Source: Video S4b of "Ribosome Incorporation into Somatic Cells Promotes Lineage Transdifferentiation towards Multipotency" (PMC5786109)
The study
The authors mix freshly trypsinised fibroblasts (human dermal or mouse embryonic) with isolated ribosomes as they are plated, then examine cell behaviour, marker expression, differentiation and cell cycle.

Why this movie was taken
It is one of two movies (S4a, S4b) for the live cell cycle analysis. The cells are mouse embryonic fibroblasts from R26p-Fucci2 transgenic embryos. Fucci2 normally marks G1 nuclei red and S/G2/M nuclei green; the paper does not spell out the colours. The methods describe culture with Lactobacillus acidophilus ribosomes in human ES/iPS medium, but the caption does not say how S4a and S4b differ, so this one could be ribosome-treated or an untreated control. Single panel: phase contrast overlaid with red and green fluorescence, IncuCyte ZOOM, 10x objective. The broad green tint at the upper left looks like uneven background. Printed clock day 0, 0:00 to day 2, 0:00; 50 frames, so roughly 1 h apart. Field 0.80 x 0.64 mm; scale bar 200 µm.

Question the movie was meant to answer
How do the cells behave over the two days after plating, and what do the red and green cell cycle signals do over that time?

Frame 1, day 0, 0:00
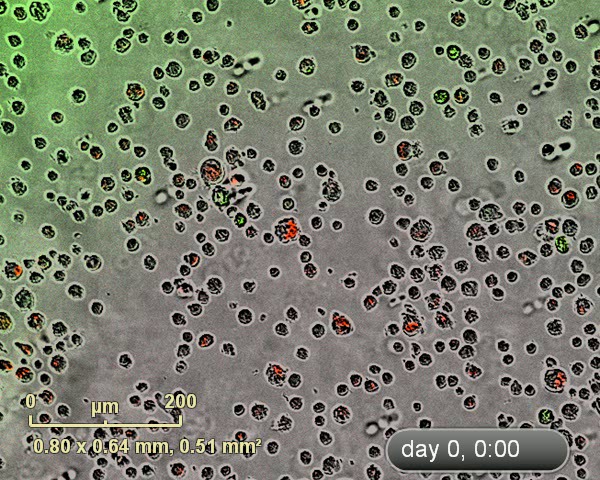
These are mouse embryonic fibroblasts, connective-tissue cells that normally grip a surface through integrins, spread by pulling on actin, and divide only while attached and supplied with growth factors. Each carries Fucci2, a pair of nuclear reporters destroyed at opposite phases: the Cdt1 fragment is degraded once S phase begins, so it marks G1 and quiescent cells, and the geminin fragment is degraded from late mitosis through G1, so it marks S/G2/M. The experiment asks whether cells given bacterial ribosomes at plating still attach and cycle, although this movie could equally be the untreated control.

At the clock's start the fibroblasts are freshly detached and have not re-established adhesion: nearly all are round, phase-bright-rimmed and mostly single, with no flat lamellae. Trypsin has cut their surface attachments, so cortical tension pulls them into spheres, and roundness here therefore does not indicate mitosis. Diameters run from roughly 12 to 30 µm, probably a mix of cell sizes, small clumps and some dying cells. Many cells show the Cdt1 reporter, often faintly, and only a handful clearly show geminin, which suggests that few are in S/G2/M. Many show neither; they may be in early G1, dead, or too dim or out of focus to detect.

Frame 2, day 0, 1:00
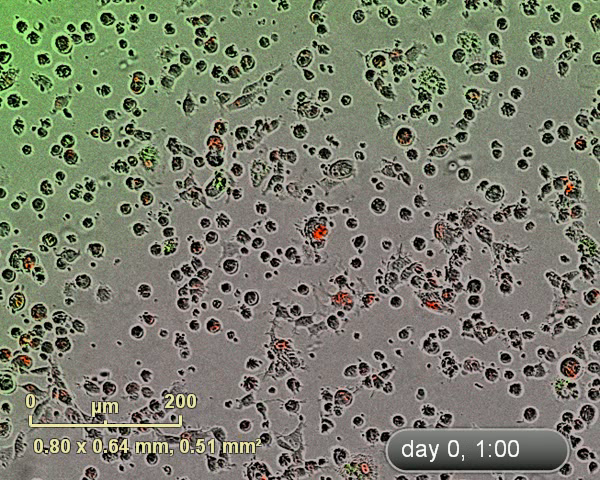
The fibroblasts are starting to re-adhere: within an hour a minority have flattened or put out short spikes and tapered processes, and a few are already spindle-shaped. In other fibroblasts, integrins engage matrix on the surface and trigger Rac- and Cdc42-driven actin assembly, which pushes the membrane outward against cortical tension; that probably happens here too. Surviving integrins or fresh matrix proteins from serum could explain the speed. Most cells remain round, so attachment is uneven, and some may be slow or dying. Many now sit in small groups. After allowing for a small view shift, only about a quarter of the Cdt1-positive cells lie within roughly 13 µm of a Cdt1-positive position of the hour before, so most cells are still loose enough to drift or be drawn together.

The Cdt1 reporter persists in scattered cells, with no clear cell cycle shift. Several flattening cells show granular green signal across much of the cell body, in at least two around a compact Cdt1-positive spot. Geminin should be nuclear outside mitosis, so my earlier geminin count may include autofluorescence.

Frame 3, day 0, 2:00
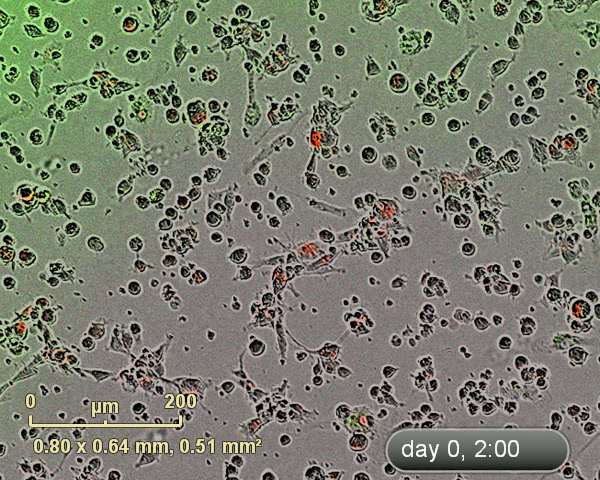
The fibroblasts are now spreading and gathering together: more cells are spindle-shaped or flattened, and loose groups of roughly five to fifteen have formed, some linked by thin processes tens of micrometres long. Actin-driven protrusions probably find neighbours as well as matrix; in other fibroblasts, N-cadherin contacts and myosin contraction then draw touching cells together. Attachment remains incomplete, since many cells are still round. Clustering alone does not reveal whether ribosomes were added, because dense or weakly adherent fibroblasts can also aggregate. Much of the apparent movement is shared across the field, so it is not migration.

The Cdt1 reporter stays in scattered single and clustered cells, with no clear change in cell cycle phase. Several cells with granular green signal can be matched to the previous hour, and one still surrounds a compact Cdt1-positive spot. This persistence makes brief mitotic dispersal of geminin less likely and favours autofluorescent vesicles, perhaps in stressed or dying cells.

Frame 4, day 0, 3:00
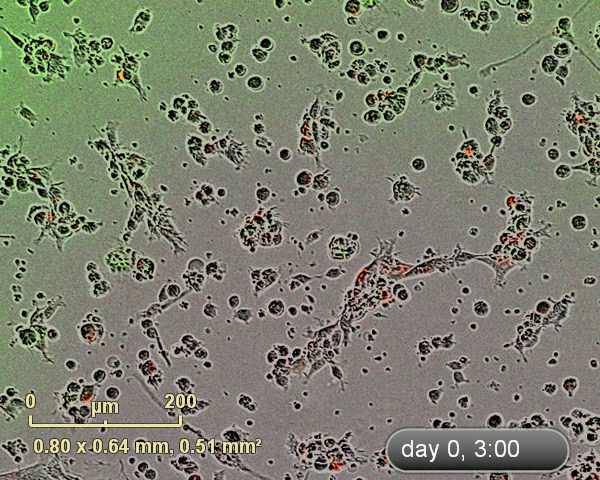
The fibroblasts are assembling into larger, tighter groups, so cohesion between cells now seems to be outpacing their spreading over the surface. Fewer cells sit alone, more bare surface separates the groups, and one chain of clusters joined by stretched cells runs for roughly 350 µm. Elongated bridges and fringes of pointed protrusions suggest that attached cells are pulling on both matrix and neighbours, probably through actomyosin tension across cadherin contacts. Loosely attached round cells could also be swept together by fluid movement; few cells can be matched across the hour, so I cannot tell how much each contributes. Many cells are still round, some probably unattached or dying.

The Cdt1 reporter now lies mostly within clusters, as expected if its cells simply joined them, with no clear change in cell cycle phase. Green signal remains granular in a few rounded cells or clumps rather than clearly nuclear, so it gives no convincing evidence of S/G2/M entry.

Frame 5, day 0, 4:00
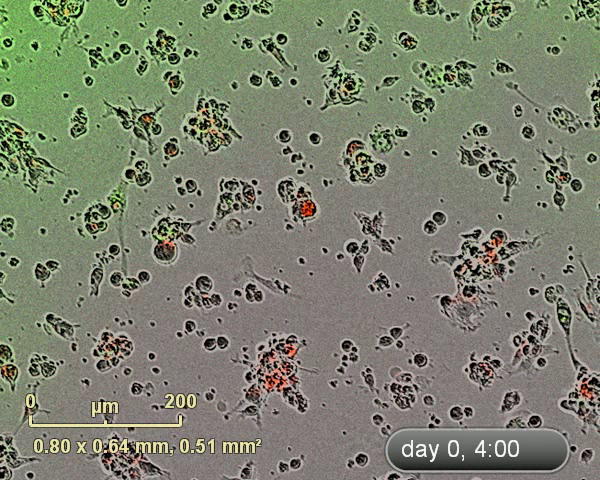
The fibroblasts remain in a mixed state of clustering and incomplete spreading. Compact groups, some fringed with pointed protrusions, sit beside stretched cells and many still-round ones. The 350 µm chain is no longer in view, but even well-spread cells cannot be matched across this hour. A shift of the field or detachment could explain its loss as well as contraction into clumps, so this is not evidence that the chain collapsed. Some attached cells are strongly polarised, including one with a tail about 100 µm long, which probably reflects anchored adhesions resisting actomyosin pull.

The Cdt1 reporter is bright in several clusters, consistent with many G1 or quiescent cells, although stacked nuclei would also raise the signal. The long-tailed cell has green signal through its body around a compact Cdt1-positive spot. My link between granular green and dying cells was therefore too narrow: attached, spread cells can show it too, and it still does not look like nuclear geminin.

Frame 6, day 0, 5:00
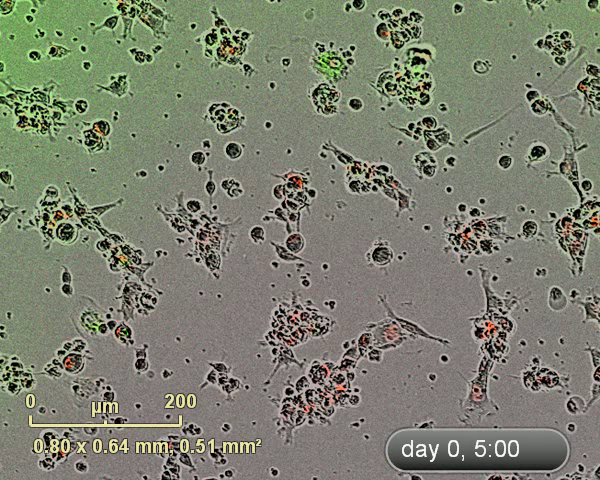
The fibroblasts are now working as anchored groups, and their tension has pulled the long chain of 3:00 apart. The cells at 4:00 cannot be matched, but the view has come back to the 3:00 area, shifted by roughly 90 µm. The stretched, Cdt1-positive cell in the middle of that chain has stayed in almost the same place, now flat and joined to a strand of packed cells on one side. The group from the chain's far end stands apart, with stretched cells extending from opposite ends, making a structure about 200 µm long. The slender cells that linked the two have let go or been drawn in. Actomyosin tension probably broke the thinnest cell-cell links while matrix adhesions at the edges held. Round single cells persist, so attachment remains incomplete.

The flat chain cell and another at the foot of the two-ended group show the Cdt1 reporter in a discrete central spot, probably the nucleus. This is clearer evidence of attached G1 or quiescent cells than the stacked signal within clusters. One granular green cell can be matched to 3:00; that persistence favours autofluorescence over geminin. No convincing S-phase entry or division is visible.

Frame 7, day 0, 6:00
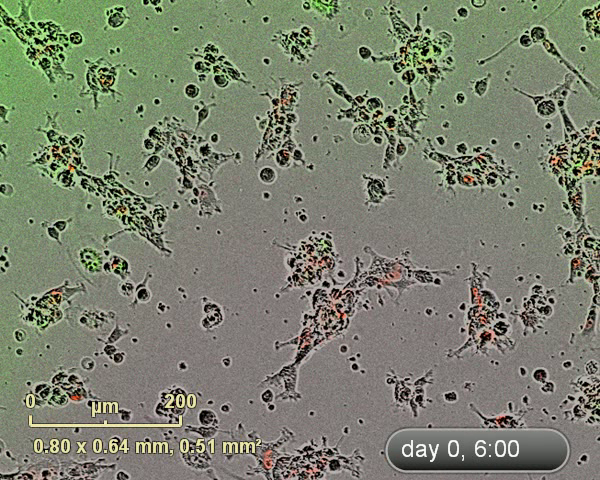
The fibroblast groups are now remodelling under their own tension, with some extending and others pulling in. The field shifted by roughly 80 µm, but many groups keep their relative positions and can be matched this time. The two-ended structure described last hour shortened from about 200 to 130 µm: one end pulled in while the other stayed near its neighbours. Loss of adhesion at one end, followed by actomyosin contraction toward the remaining anchor, would explain this asymmetry.

Elsewhere, several groups of round cells have sprouted pointed protrusions or drawn out into strands, and a few groups appear to have joined. A round single cell and a small Cdt1-positive group have also gained spikes, so late attachers are still spreading.

The Cdt1 reporter remains in clusters and spread cells. Granular green persists in two matched cells, further disfavouring brief mitotic dispersal of geminin. No convincing S-phase entry or division appears.

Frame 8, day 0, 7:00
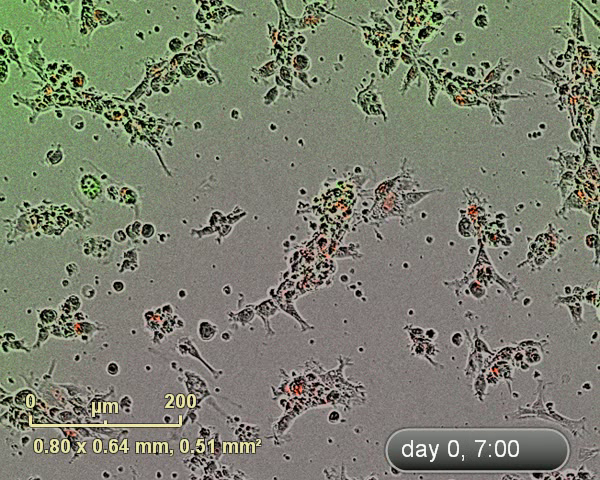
The fibroblast groups are joining into cords while some of their older connections give way, as expected when cell-cell cohesion and contractility compete with matrix adhesion. The field shifted by roughly 95 µm, but the main groups can be matched. In the central structure, the round group and the neighbouring strand now form one continuous mass, while a flat, Cdt1-positive cell that had bridged to the strand now sits apart, still spread. Its link probably broke under tension while its matrix adhesions held. At the strand's other end, several separate legs replace a single broad foot, suggesting renewed anchorage.

Elsewhere, a broad group has narrowed and reached a nearby chain through a stretched cell, and two other groups have closed the gap between them. Pulling by protrusions already in contact is a likely cause.

The same granular green cell stays round and the Cdt1 reporter persists in groups and flat cells, with no convincing nuclear geminin or division. Reorganisation is proceeding without visible cell cycle entry.

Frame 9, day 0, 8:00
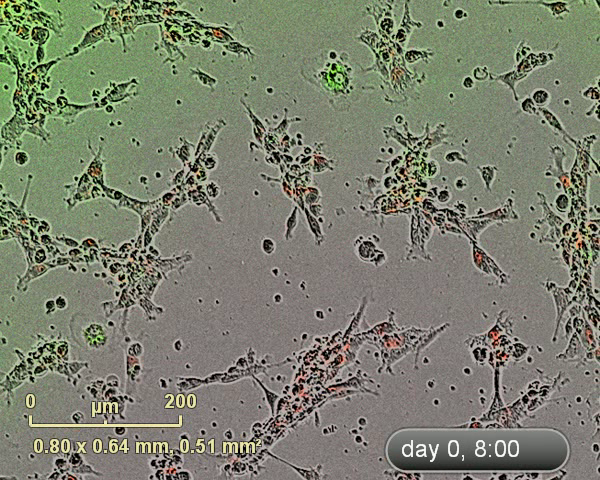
The fibroblasts are lengthening their anchored groups and wiring them into a network, with new bridges spanning former gaps. The view shifted by roughly 200 µm, but most groups can be matched. A small separate group has roughly doubled in length, from about 70 to 145 µm, and now reaches toward the central mass. Near the branched chain, a Cdt1-positive group has gained a cellular bridge to a strand it was separate from. Actin-driven protrusion probably makes these contacts, then adhesion and myosin tension align the cells. Another group's neck has become longer and thinner, consistent with pulling between anchors.

The flat Cdt1-positive cell again appears to touch the central mass, so last hour's separation was reversible.

The persistent granular green cell has a thin surrounding veil, as does another newly in view. My calling it simply round was wrong: these look like spread cells with a vesicle-rich centre, still unlike nuclear geminin. No convincing division or S-phase entry is visible.

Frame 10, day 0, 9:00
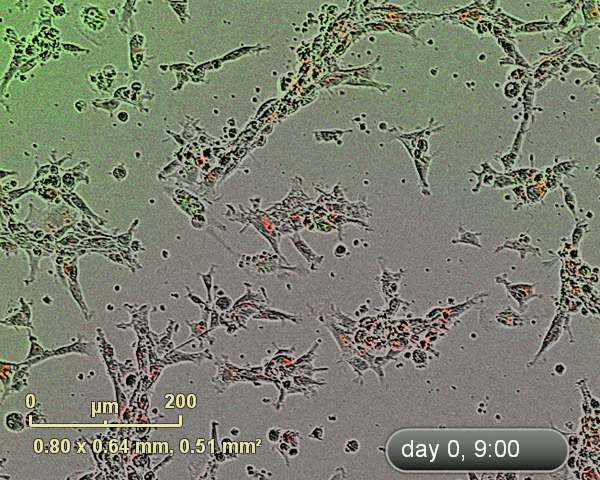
The fibroblasts are extending their network by closing short gaps, while at least one side link appears to give way. The view shifted by roughly 420 µm, so most groups here are new and only the structures along the shared strip can be compared. There, the flat Cdt1-positive cell stays joined to the central mass and has become more elongated. The gap of about 30 µm between it and the neighbouring Cdt1-positive group is now crossed by a thin process. The thin stalk below that group is now a thicker cellular link, probably because cells moved or were drawn along it.

By contrast, the slender cell that had tied a side strand to the central mass now seems to lie along the mass. The strand persists without that link, so adhesion to the surface probably holds it in place.

The granular green cell persists, and similar vesicle-rich, veiled cells are newly in view. Discrete Cdt1-positive nuclei remain in spread cells, with no convincing nuclear geminin or division.

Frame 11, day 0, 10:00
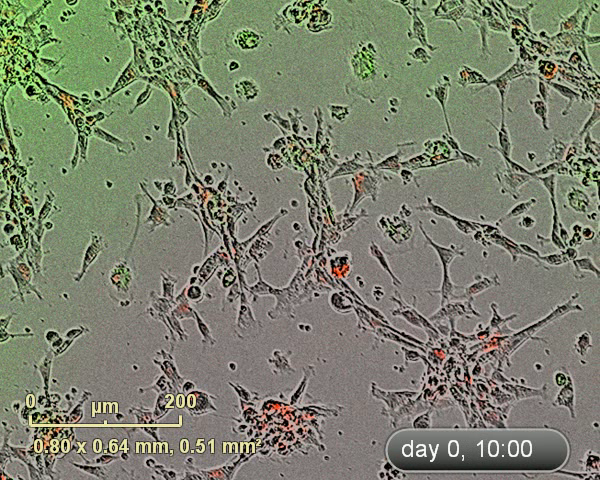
The fibroblasts here are organised as a network of cellular cords under tension, but I cannot match any cell or group to the previous hour with confidence. The view probably moved to mostly different cells, so the denser network is not evidence of an hour's growth. One cord runs about 350 µm from a spiky group to a star-shaped hub, whose spread cells radiate outward. Straight, aligned cells between such hubs fit actomyosin pulling on both neighbours and matrix. Separate spindle-shaped cells show that attachment does not always lead to incorporation.

The Cdt1 reporter marks several spread cells and is strongest in a compact, spiky group and a round cell on the cord. That fits G1 or quiescence, though stacked nuclei and, where the signal is patchy, autofluorescence could contribute. Granular green fills veiled cells, including one with a roughly 100 µm tail and a Cdt1-positive spot, as in the tailed cell at 4:00. Nuclear geminin and division remain unconvincing.

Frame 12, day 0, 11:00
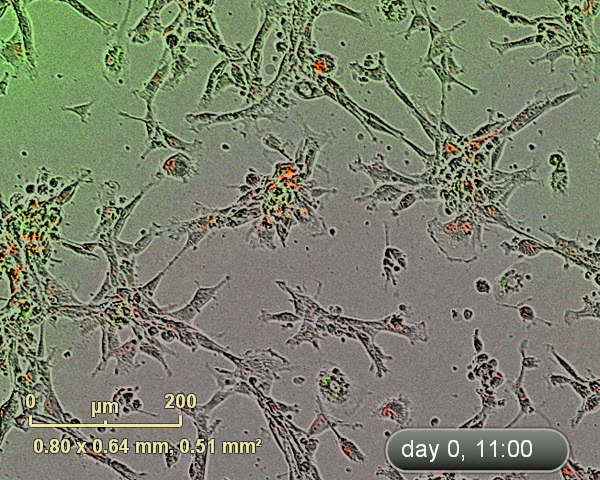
The fibroblast network is both stretching and recruiting neighbours. The view moved by roughly 270 µm, but this time the hub, the cord and the tailed granular cell can all be matched. Between the hub and the round Cdt1-positive cell, the cord has lengthened from about 170 to 200 µm, so hub contraction is not simply reeling everything in; sliding or extension of the aligned cells under tension would explain it. A separate spindle cell above the hub now appears to be continuous with one of its arms, probably through protrusions meeting and then adhering.

The compact spiky group has moved about 25-35 µm relative to the hub, nearer the cord, and now carries a stretched cellular chain on one side, consistent with unequal pull from its arms.

The Cdt1 reporter persists in that group and in the round cell, and the tailed cell keeps its granular green body. Over this matched hour, no convincing nuclear geminin or division appears, so the network is still growing by joining cells rather than by visible proliferation.

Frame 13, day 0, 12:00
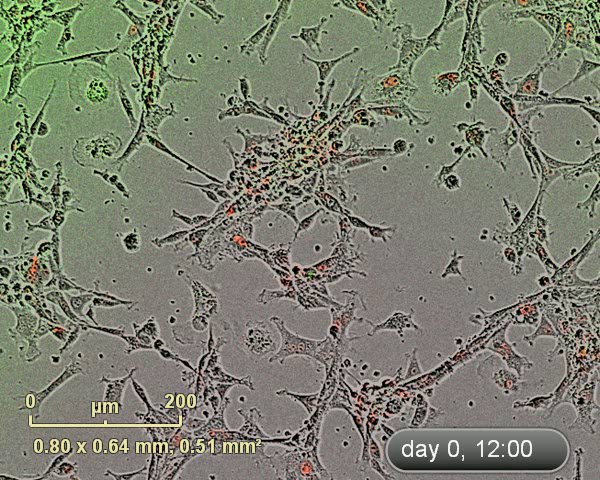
The fibroblasts in view form a connected network of tense cords and contractile hubs, but I cannot confidently match any cell or group to the previous hour. The view probably moved to mostly different cells, so this larger hub is not evidence of an hour's merging. Its densely packed core, with spread cells, is about 350 µm long including its arms. A separate straight cord of about 370 µm fits aligned cells pulling between anchorages. Below the hub, cells encircle a gap of roughly 80 µm, probably because their links join end to end while matrix adhesions resist closure. A few spread cells remain separate.

The Cdt1 reporter marks discrete central spots in several flat cells, as expected for attached G1 or quiescent cells. Veiled granular cells now differ in green signal, and one is almost without it, so vesicle-rich appearance alone does not predict autofluorescence. A compact green spot beside a Cdt1-positive one in the ring could be nuclear geminin, but overlapping cells and debris leave it ambiguous. No convincing division is visible.

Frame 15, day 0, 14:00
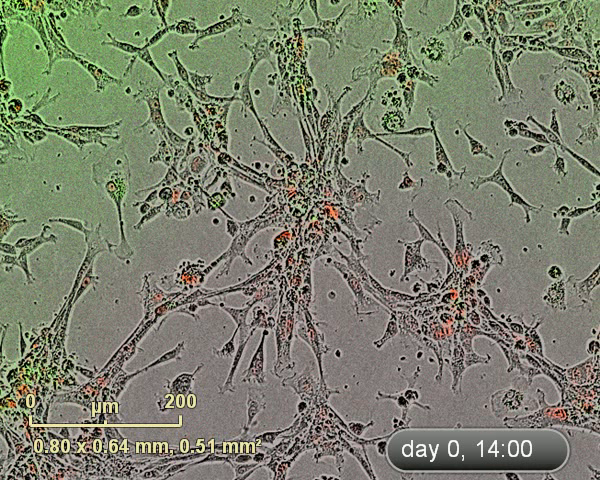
The fibroblast network is condensing into fewer, larger hubs. The groups at 12:00 cannot be matched, but the views at 13:00 and 14:00 have returned to the area seen at 10:00-11:00. There, the compact spiky group and the cord beside it, separate at 11:00, had become one long central hub by 13:00, and the earlier star-shaped hub is now the Cdt1-positive group next to it. In the last hour these two drew closer by roughly 20 µm, still joined by a curved cord; myosin contraction along the connection is a likely cause. On the same side, a thin chain leading from the central hub has broken up, leaving spindle-shaped and star-shaped cells apart but still spread. Their cell-cell links probably failed before their matrix adhesions.

The tailed granular cell of 10:00 is still here, its body within about 30 µm of the same place. Its tail now extends the opposite way, with a thin veil at the other end. Such repolarisation shows that a vesicle-rich cell can be alive and active without travelling, perhaps a stressed fibroblast or a macrophage carried over from the embryo.

Bright Cdt1 signal persists in both groups; neither nuclear geminin nor division is convincing.

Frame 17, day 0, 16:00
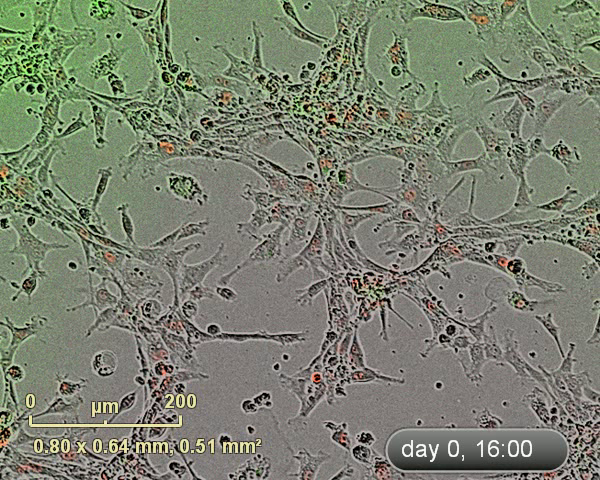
The fibroblasts are flattening out around an anchored hub and roofing over the bare surface beside it. The views at 14:00 and 15:00 do not match, but the hub at 15:00 can be followed across the last hour, after allowing for a view shift of about 270 µm. On one flank, an open gap between the hub and its neighbours is now crossed by broad, flat cells that divide it into several smaller, smooth-edged openings. Lamellipodial spreading from both sides is a likely cause. A large flat Cdt1-positive cell beside the hub keeps its place, so the hub is firmly held. Cells around the openings form smooth, inward-curving edges, including one long arc near a lower hub. This is the shape expected when actomyosin pulls along a free edge while matrix adhesions hold its ends. A straight strand of about 140 µm ends in open space, so its tip is probably gripping matrix rather than a neighbour.

The Cdt1 reporter marks discrete central spots in many flat cells, fitting G1 or quiescence in well-attached cells. A compact green spot in a round cell near the centre could be geminin, but its dark, dense body makes autofluorescence or death equally plausible. Division remains unconvincing.

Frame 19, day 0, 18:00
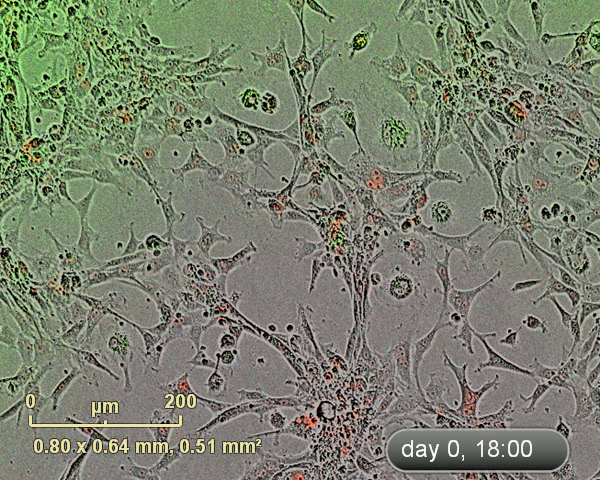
The fibroblasts are now covering bare surface as well as redistributing tension along their cords. Between 16:00 and 17:00, after a view shift of about 190 µm, two neighbouring gaps near the lower hub merged into one smooth-edged opening roughly 130 µm wide. The thin cellular bridge between them probably broke or retracted, letting actomyosin along the remaining rim pull it open. The strand ending in open space persists but is thinner, with a broader cell at its end, which supports my guess that its tip grips matrix.

The cells at 18:00 are not those of 17:00, but the area is the one seen at 14:00. The tailed granular cell is within a few micrometres of its earlier place, and the central hub is still dense, now above and below a thin cord. In a shared strip, smooth, bare-looking surface has fallen from about 14% to 10%, as flat cells fill spaces around the hub. This is real spreading over four hours, not a change of view.

Discrete Cdt1-positive nuclei remain in flat cells, fitting G1 or quiescence. One star-shaped cell has red signal through much of its body, so autofluorescence may contribute there. Granular, veiled cells again vary in green signal; nuclear geminin and division remain unconvincing.

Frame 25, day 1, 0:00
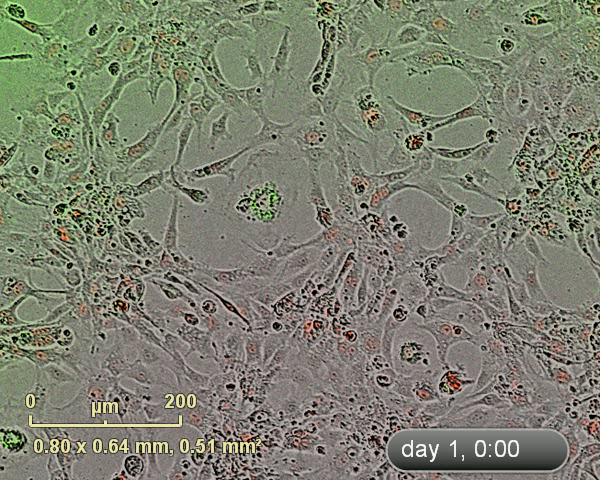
The fibroblasts now form a much more continuous sheet, with broad, thin cells filling much of the space between cords and packed groups. The cells of 18:00 cannot be seen here, but this area was also in view at 17:00 and 20:00. In it, smooth, bare-looking surface fell from about 16% to 9% and then 7%, and the 18:00 area also filled in by 21:00. Real spreading is therefore the cause. Rac-driven lamellipodia and maturing matrix adhesions probably let cells flatten as cluster tension is shared across more anchors. Smooth, inward-curving rims remain around gaps, one about 140 µm long, so edge contractility persists.

One granular green cell has a very wide veil, over 100 µm across, with green around its centre rather than filling a nucleus. It has stayed in place since 17:00, when a round body about 25 µm across sat against it; that body has since shrunk. Engulfment and digestion would explain this and fit a macrophage or a phagocytic fibroblast with bright lysosomes.

The Cdt1 reporter marks faint, discrete nuclei in many flat cells, consistent with G1 or quiescence. With no convincing nuclear geminin or division, the fuller sheet is better explained by flattening than by proliferation, although dim geminin could be missed.

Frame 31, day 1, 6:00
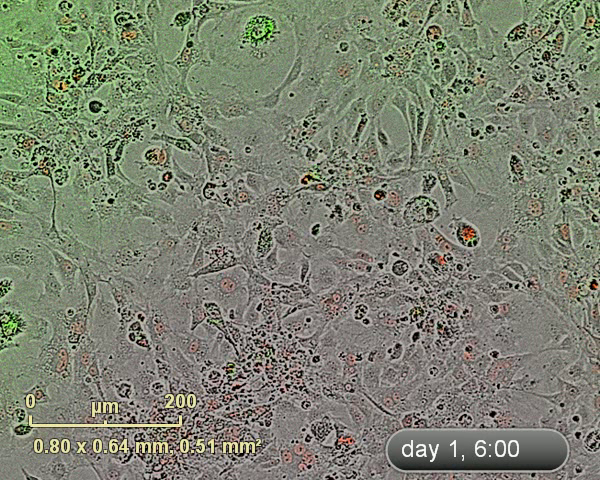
The fibroblasts are consolidating a nearly continuous sheet while tension keeps reshaping the remaining gaps. The view alternates between two areas: 1:00, 2:00, 4:00 and 5:00 share cells with each other, and 6:00 returns to the area of 0:00. In the first, openings separated by stretched cells at 1:00 became one rounded gap, roughly 150 µm wide, by 4:00. The separating cells probably lost adhesion or retracted, letting contractile rim cells round the opening. By 5:00 it appears smaller, perhaps through cells spreading inward.

In the second area, the granular green cell with the wide veil has not moved, its neighbours now press closely around the veil, and the round body against it has gone, as expected if it was digested. Three other granular, veiled cells kept almost the same spacing from 1:00 to 4:00. Both facts suggest firm anchorage, which fits enlarged senescent fibroblasts or settled macrophages better than roaming ones.

At 6:00, flat cells show faint Cdt1-positive nuclei, consistent with continuing G1 or quiescence. A large rounded cell with patchy red signal was already present at 0:00, so it is not in mitosis. Green remains granular, with no convincing nuclear geminin or division; abundant dark fragments and vacuolated cells suggest that some cells are stressed or dying.

